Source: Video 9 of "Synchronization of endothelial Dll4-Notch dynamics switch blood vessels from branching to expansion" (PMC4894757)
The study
The authors follow expression of the Notch ligand Dll4 in endothelial cells of sprouting vessels, in mouse embryonic stem cell-derived embryoid bodies and in mice, and test how the levels of Vegf and Dll4 affect it.

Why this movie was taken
It is the high-Vegf condition (500 ng/ml; normal is 50 ng/ml) of a time-lapse comparison. The embryoid body, in collagen I gel, is from 3Dll4-dVenus cells, which carry one extra Dll4 copy linked to dVenus, a destabilised fluorescent reporter of Dll4 expression (half-life about 15 min). Confocal z-stacks were taken every 30 min. Reporter intensity is a heatmap, dark blue/purple low to yellow/white high. Grey balls are 10 µm analysis spheres placed in the sprout in Imaris, not cells; coloured lines are presumably their tracks. The paper uses sets filling the sprout, two neighbouring spheres, or one at the tip; the film probably replays the same recording with each. The authors note sample drift along x. Clock 0 to about 30 h; scale bar 20 µm.

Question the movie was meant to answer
Under high Vegf, how does reporter intensity in different parts of the sprout change over time, and how does the sprout tip move?

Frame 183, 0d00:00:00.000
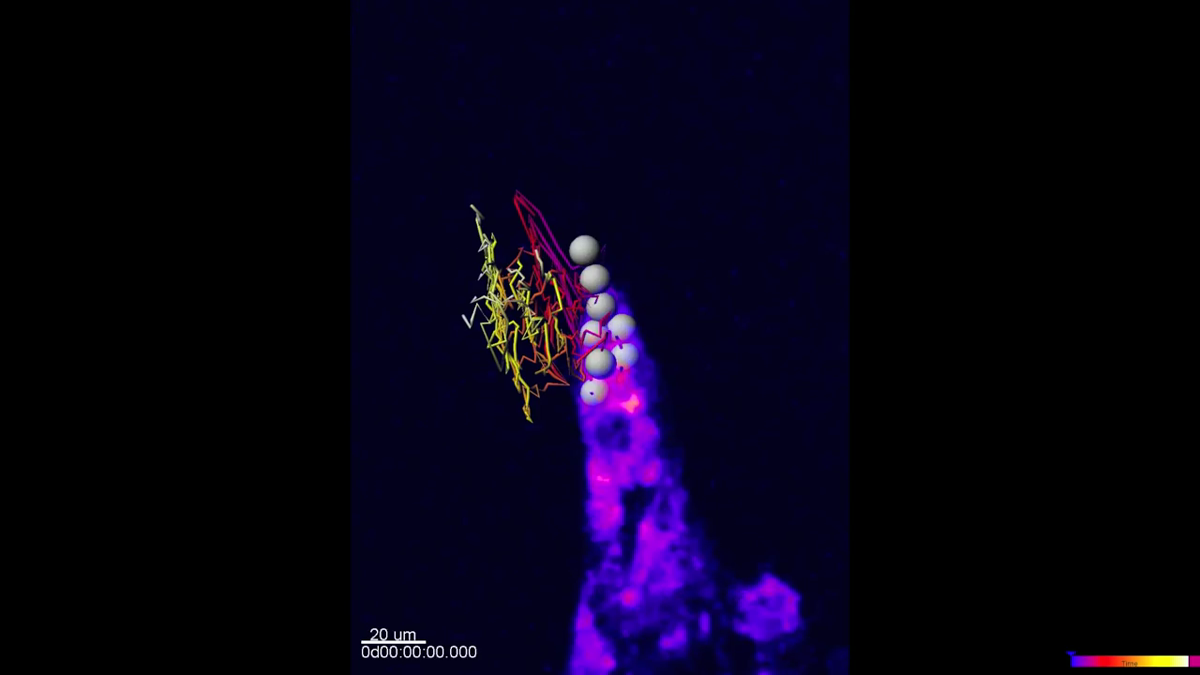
Endothelial cells from an embryoid body are invading the collagen as a multicellular sprout, broad at its base and narrowing to a tip. In sprouting vessels generally, Vegf acting through Vegfr2 raises Dll4, and Dll4 activates Notch on neighbouring cells, lowering their Vegf responsiveness and their own Dll4. This feedback normally lets neighbours diverge, so that some lead as tip cells while others follow as stalk, and they can swap roles as Dll4 rises and falls. Tenfold excess Vegf tests whether that divergence holds when every cell is strongly driven. Because dVenus decays with a half-life of about 15 min, its brightness follows recent Dll4 expression, although 30 min sampling would miss faster changes.

At time zero, Dll4 expression is widespread but mostly low to moderate along the sprout and in a separate cell or cell group near the base. It is patchy rather than confined to the tip: the two strongest spots lie about 20 and 40 µm behind the visible front, on opposite sides, the forward one partly hidden by spheres, with smaller ones further back. The leading edge is weak, and the foremost spheres extend past detectable reporter. Dark gaps in the stalk could be lumen, spaces between cells or cells with little Dll4. One frame cannot show whether these differences are stable or whether neighbours change together.

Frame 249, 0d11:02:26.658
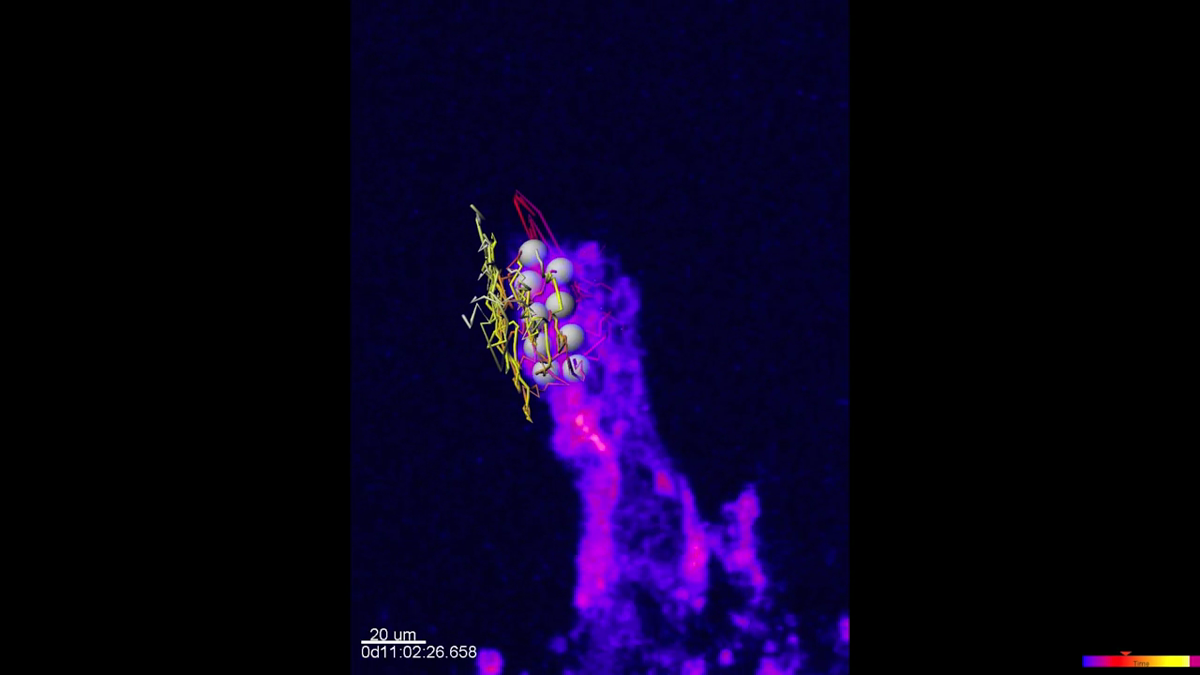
The sprout widens at its front instead of making lasting forward progress. Thin processes leave the tip at 3-3.5 h and the front is forked by 4 h. One branch then shoots out within about an hour, is still out at 7 h but has pulled back by 9 h, leaving a broad, blunt head at 11 h. Sideways drift cannot explain this change of shape. Probably several strongly Vegf-driven cells compete to lead and none keeps the position.

Dll4 expression stays widespread but its peaks move: behind the tip at 1-3.5 h, then most strongly at the base of the fork at 5-9 h, with a lesser spot along one side of the stalk, then only a weaker focus behind the head at 11 h. With so short-lived a reporter, these spots reflect renewed expression, although cells carrying it forward could contribute. By 11 h the head has no intense spots, yet one side already expresses more Dll4 than the side leading into the flank strand, so neighbours have not become equal. In computer models, high Vegf with delayed Notch feedback makes cells oscillate together instead of settling into a stable pattern (PMC2762315), which such rises and falls could reflect. The separate group near the base, meanwhile, extends protrusions and comes to lie against the stalk.

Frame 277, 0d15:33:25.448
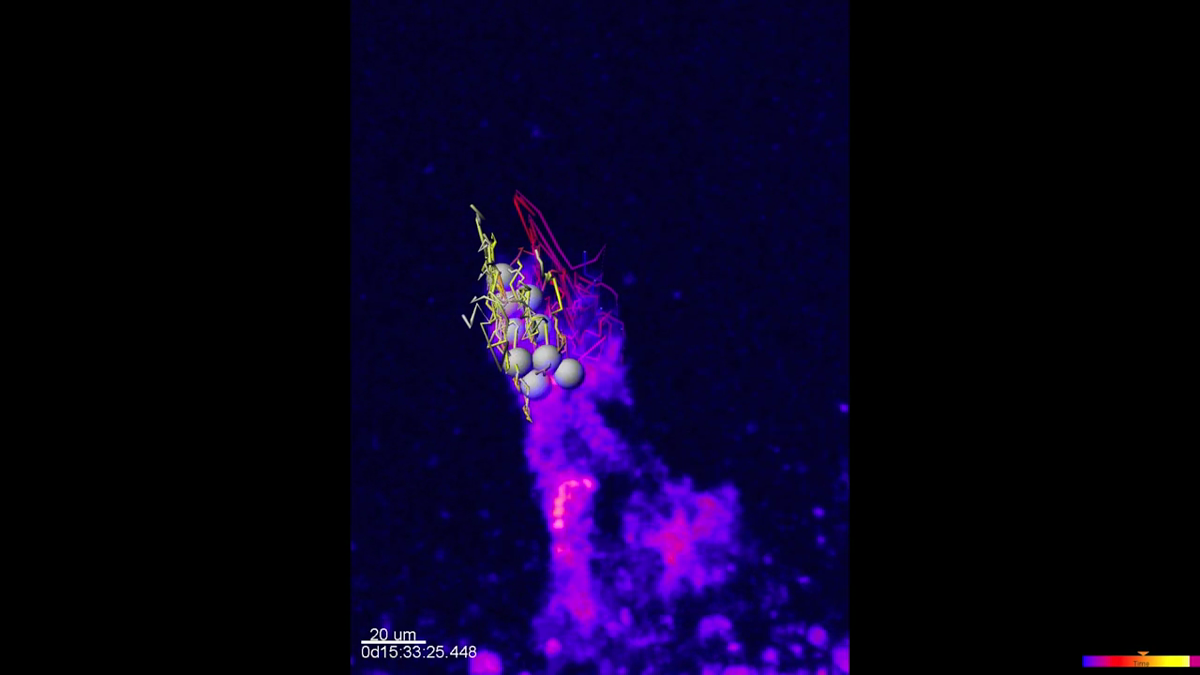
The sprout comes apart along its length rather than advancing. The flank strand that joined the broad head to the base thins between 12 and 14 h and is no longer continuous by 15 h. Its lower cells gather with the neighbouring group into a ragged, many-pointed cluster. The long dark gap in the stalk therefore looks more like space between strands than lumen. Probably the strand's cells lost contact and were pulled baseward, though Dll4 shutdown could also hide a thin bridge. The head also slips back slightly, so still no cell holds a lead.

Dll4 falls across the whole sprout: intense spots become scarce from about 11 h in head and stalk alike, a shared low phase that is not bleaching, since some foci soon brighten again. The strongest remaining expression shifts baseward along the stalk. It dims around 13 h, returns at 14 h and forms an elongated focus by 15.5 h, so this is renewed expression, in the same or different cells. The head has no intense focus for much of this time, and its strand side stays dimmer than its stalk side, so even the low phase is not uniform.

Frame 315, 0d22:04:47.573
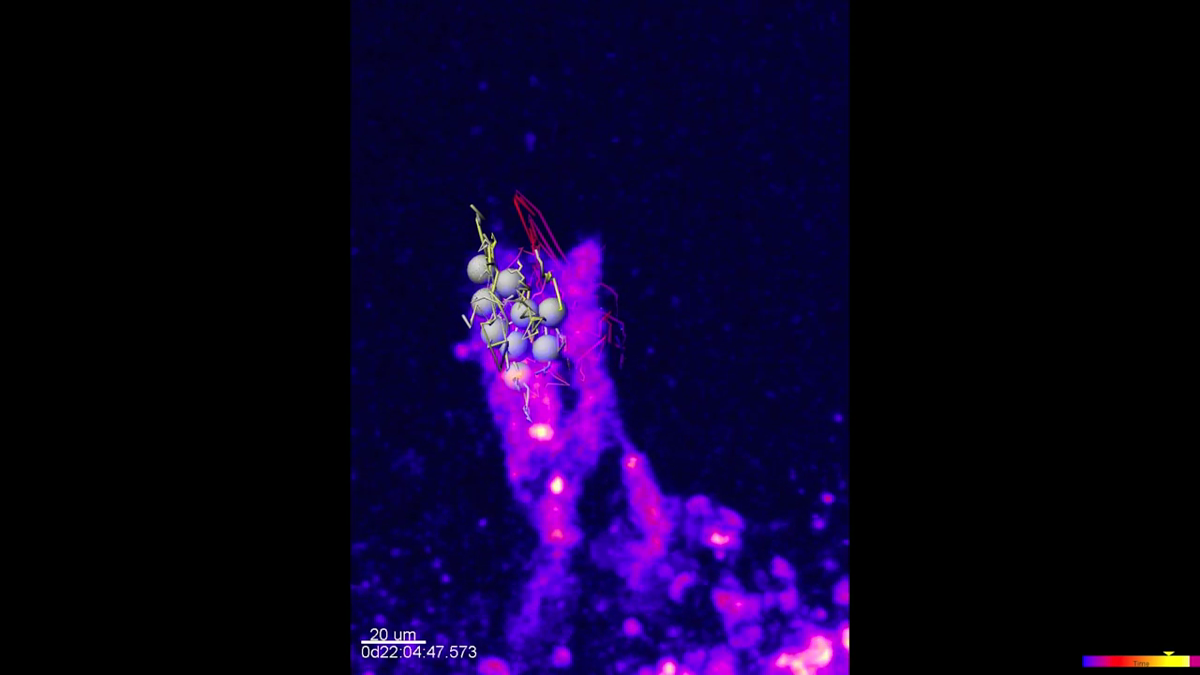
The sprout's connections prove reversible. By 16 h a dim strand again links the head's flank to the basal cluster, loosens at 17 h and is back by 17.5 h, so the earlier break was either temporary or a thin bridge with too little Dll4 to see. By 19 h the strand has let go of the cluster and folded into a thicker stalk. The cluster then splits, and by 22 h one part has stretched into a spindle whose fine process reaches the flank. Probably these cells are pulling on and re-contacting one another. One side of the head becomes a forward-pointing column, only a modest gain.

Dll4 ends its low phase in sequence rather than everywhere at once. The head brightens first, at 17.5-18.5 h, while the old stalk focus shrinks; the stalk and cluster follow from about 19 h and carry the intense foci by 21-22 h, when the head is only moderate. Neighbours within each region may thus fluctuate together while head and stalk are offset by one to two hours, which fits neither stable tip-stalk divergence nor sprout-wide synchrony. Some compact spots, especially in rounded basal bodies, could instead be autofluorescent dying cells.

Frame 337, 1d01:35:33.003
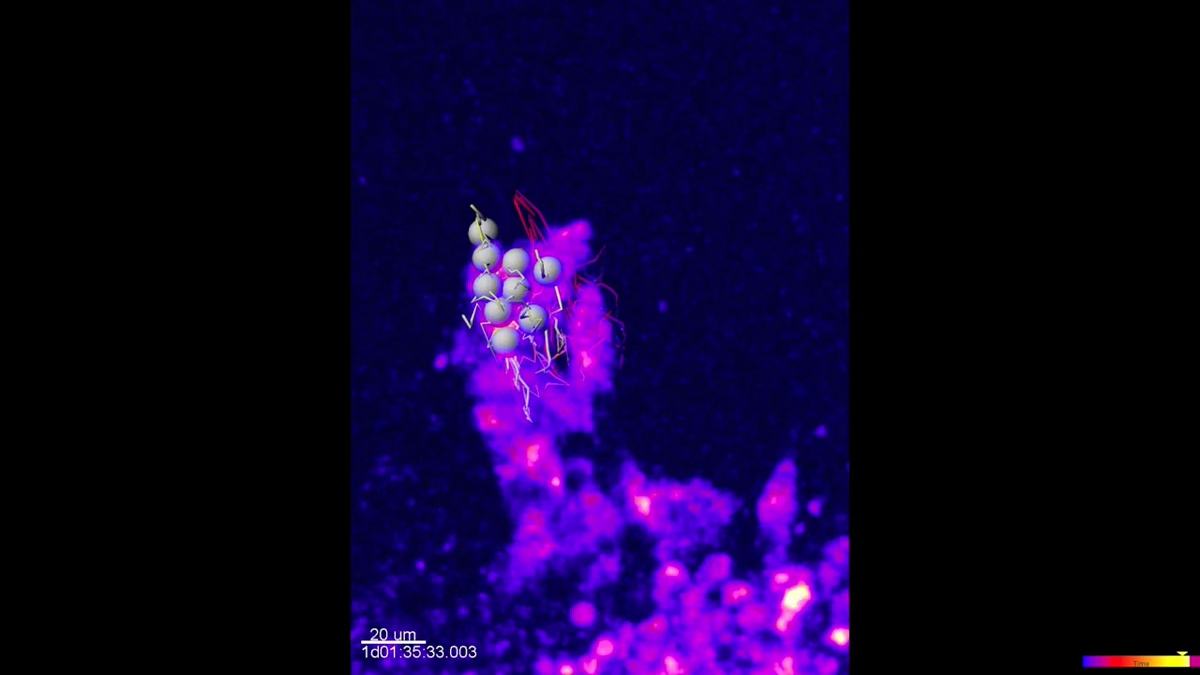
The side strand rejoins the sprout and then breaks again, so these endothelial contacts keep turning over without building a stable stalk. Within half an hour the spindle's fine process broadens into a continuous bridge to the flank. It then thins from about 23.5 h, is a faint thread by 24 h and is gone by 24.5 h, leaving the flank column blunt and the basal cluster pointing toward it. Probably opposing traction from head and base stretches the junction until it fails. The cluster nears the stalk's base instead, while the forward column bends and gains only a few micrometres.

Dll4 peaks appear behind the head and in the strand at 23-24 h as the stalk focus stretches and weakens. The peak behind the head is still strong at 25 h and smaller at 25.5 h, and the strand's focus persists. The earlier rise therefore does not give way to a uniform fall: synchrony looks partial at best. These shifting, elongating stalk foci suit living cells better than dying ones.

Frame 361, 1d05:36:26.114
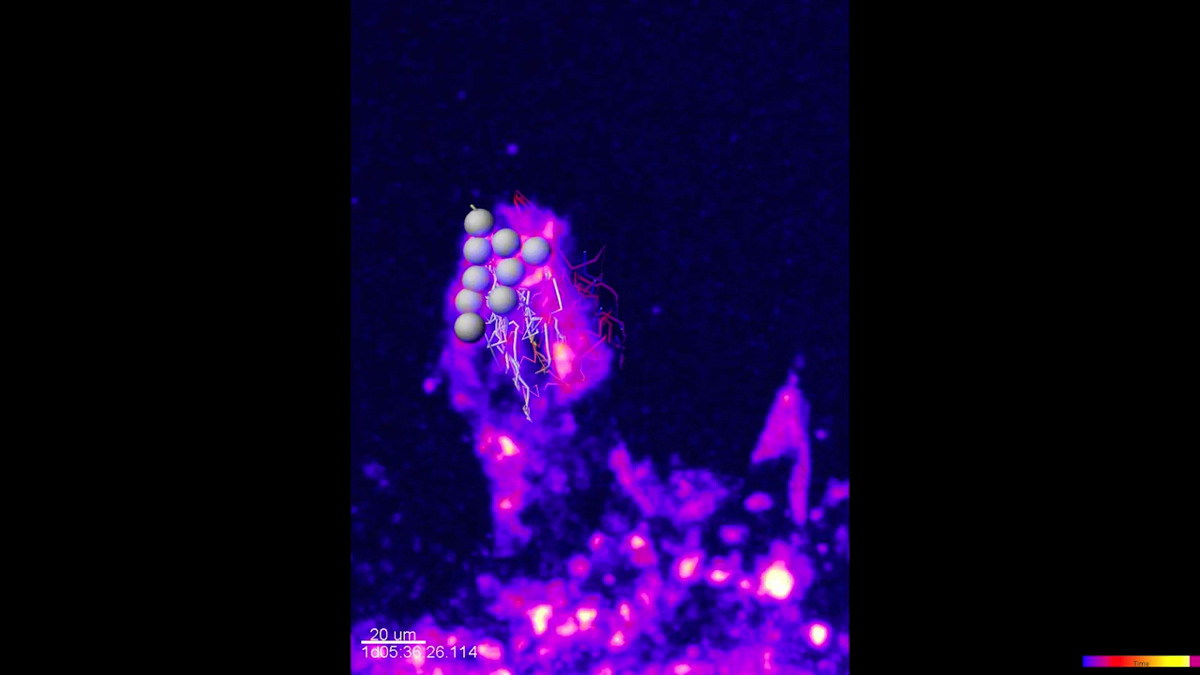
The sprout briefly rebuilds its side strand, then loses it again: cells and thin links join flank to basal cluster by 26.5-27 h, but by 28 h they have parted, leaving a blunt flank and a pointed process on the cluster side. The stalk also narrows at its base, through retraction or Dll4 falling below detection. The head gains only a few micrometres.

A cell at the embryoid body's edge invades more effectively. It sends a long process into the collagen by 27.5-28 h, then its body moves forward by 29 h, trailing a thin tail, probably by gripping the matrix ahead and pulling. Its Dll4 stays modest, so leading here does not require the brightest expression.

Dll4 climbs first in the head, which is bright on both sides by 26-26.5 h, then in the lower stalk at 28-29 h and the flank by 28.5-29.5 h, while the cluster stays dim. This second rise again overlaps between regions but does not start in them together, so synchrony is partial. The persistently bright rounded body at the base could be sustained expression or a dying, autofluorescent cell.

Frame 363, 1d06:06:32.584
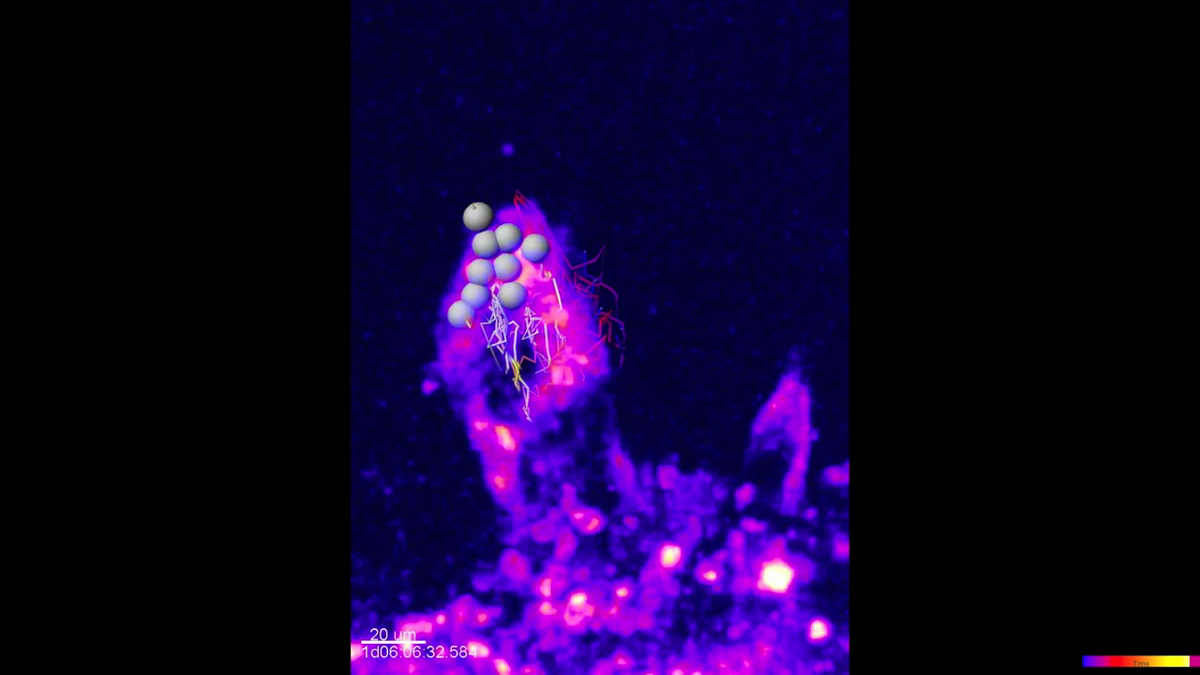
The cells in the sprout's flank lower their Dll4 from its peak while some neighbours hold theirs. The flank's single intense focus breaks into several moderate patches as the two stalk foci persist. The head is uneven too: the compact focus on its stalk side shrinks while its middle brightens, so the second rise does not end in one synchronous fall. The changes fit a short-lived reporter following a drop in transcription, though cell movement through the stack could also spread the signal.

The contacts keep turning over. Patchy, weakly expressing cells now fill much of the gap between the stalk's narrow base and the embryoid body, probably by moving in or raising Dll4. The basal cluster dims, but a very faint thread may again reach the flank. The head tapers slightly without clear advance, and the separate invading cell also stalls, thinning into an arch as its Dll4 falls slightly. The brightest basal body barely moves or fades, which strengthens the dying-cell explanation without proving it.

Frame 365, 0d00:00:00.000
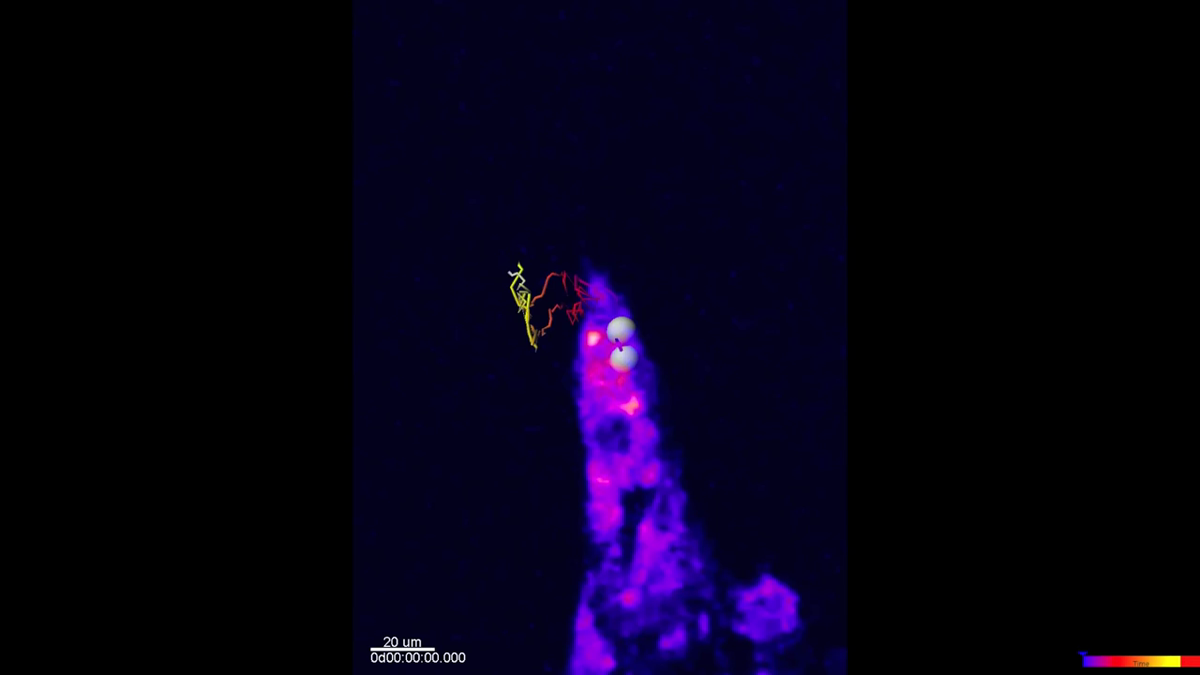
The sprout has not collapsed back to its early form: the clock has returned to zero, so this is the same recording replayed with two neighbouring analysis spheres. With fewer spheres in the way, the starting sprout shows its two main Dll4 foci on opposite sides behind the weakly expressing tip, the forward one stronger, so early expression was already uneven along the leading region.

The paired spheres ask whether adjacent regions raise and lower Dll4 together or in opposition. Lateral inhibition should push touching cells apart, whereas strong shared Vegf drive could keep them in phase. Their centres are only about 10 µm apart and no membrane is marked, so both could sample one elongated cell, which would mimic synchrony.

Against the 30 h state, this tapered column became a broad head on a narrow stalk, with its front only about 20 µm further forward, not corrected for drift. The cells thus remodelled far more than they advanced.

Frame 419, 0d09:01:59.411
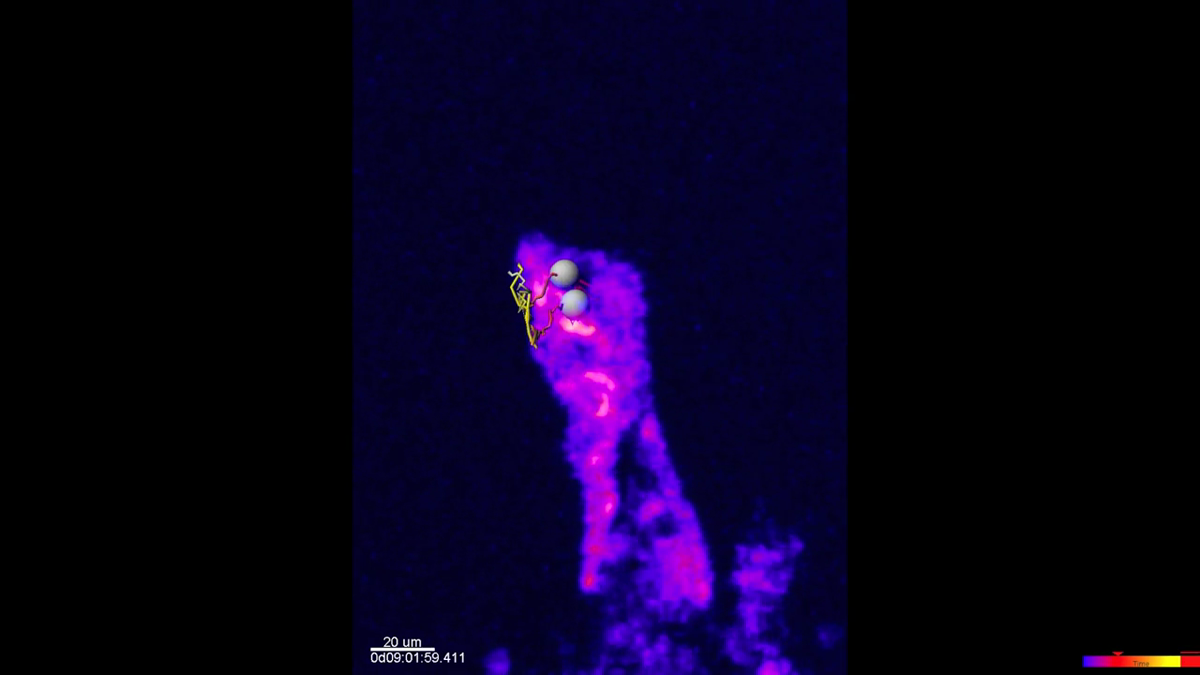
The sprout's head forms by rivalry between two branches, and with fewer spheres in the way their Dll4 can be followed. The side that puts out a thin process at 3 h grows the longer branch by 5 h, while a second branch grows beside it. The longer one carries a small Dll4 focus near its front from 5 h, brightest at 7 h, yet by 9 h it has shortened and the notch has filled. High Dll4 therefore does not secure the lead; probably the second branch's cells remain motile under strong Vegf.

Dll4 flares behind the pair at 1 h, spreads baseward as a chain by 3 h and weakens at 4 h, then intense foci form around the pair at the fork's base from 5 h and persist just behind it at 9 h.

The spheres hide what they sample here, but the same recording without them shows both regions rising from about 4 h, peaking together at 6.5-8 h and falling by 9 h. Adjacent regions are thus in phase through this pulse, as strong shared drive predicts, although one cell could span both and the spheres are shifted between frames. The stalk strands' basal ends also become blunt by 9 h, through retraction or Dll4 loss.

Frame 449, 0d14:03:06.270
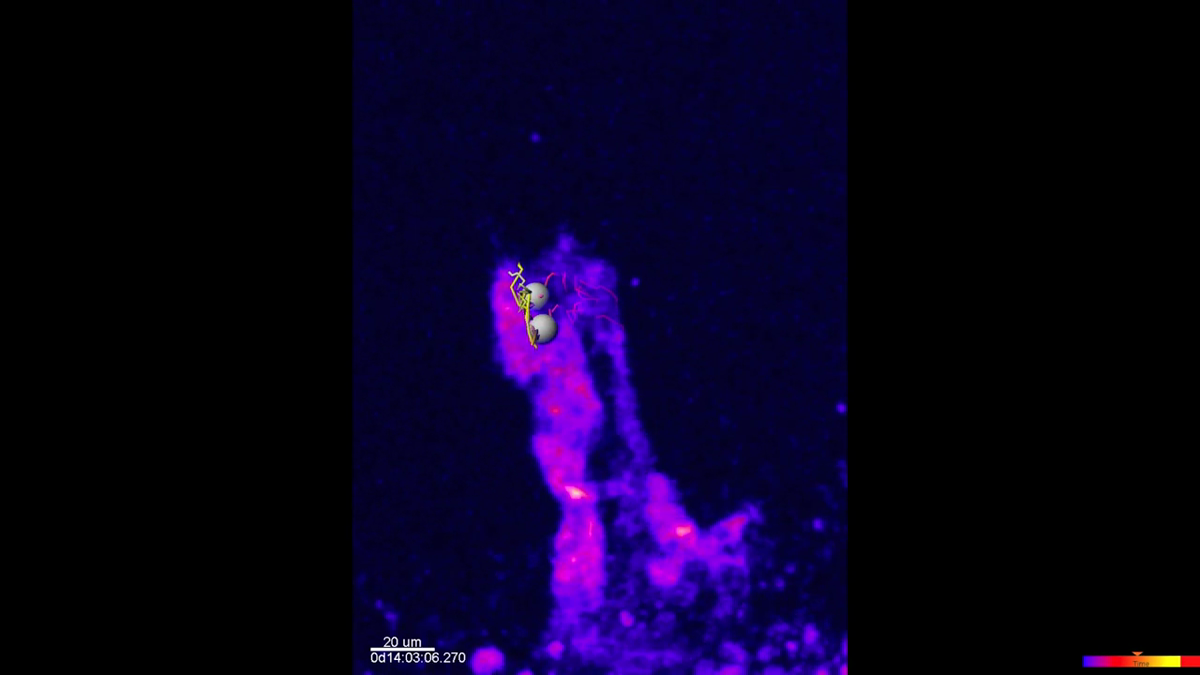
The sprout splits lengthwise before its flank strand breaks. Small gaps open behind the head from about 10 h, enlarge, and by 14 h leave a thick stalk beside a thin but still continuous strand. Probably cells sharing few junctions are pulled apart as the strand stretches. The neighbouring group meanwhile joins the strand's base, so contacts form there as they loosen higher up.

Dll4 stays moderate along the stalk side of the head, where the paired spheres sit, but is lower on the strand side from about 10.5 h, although the strand's thinness could exaggerate this. Intense spots meanwhile become rare in head and stalk alike by 11-12 h, so the sprout enters a shared low phase after its earlier pulse.

The main stalk focus moves about 20 µm baseward between 10 and 14 h, fading by 13 h and brightening again at 14 h. This gradual path favours one cell, or a few, moving back while pulsing Dll4, though relay between neighbours remains possible. A cluster focus also brightens at 14 h, so some separate regions rise together.

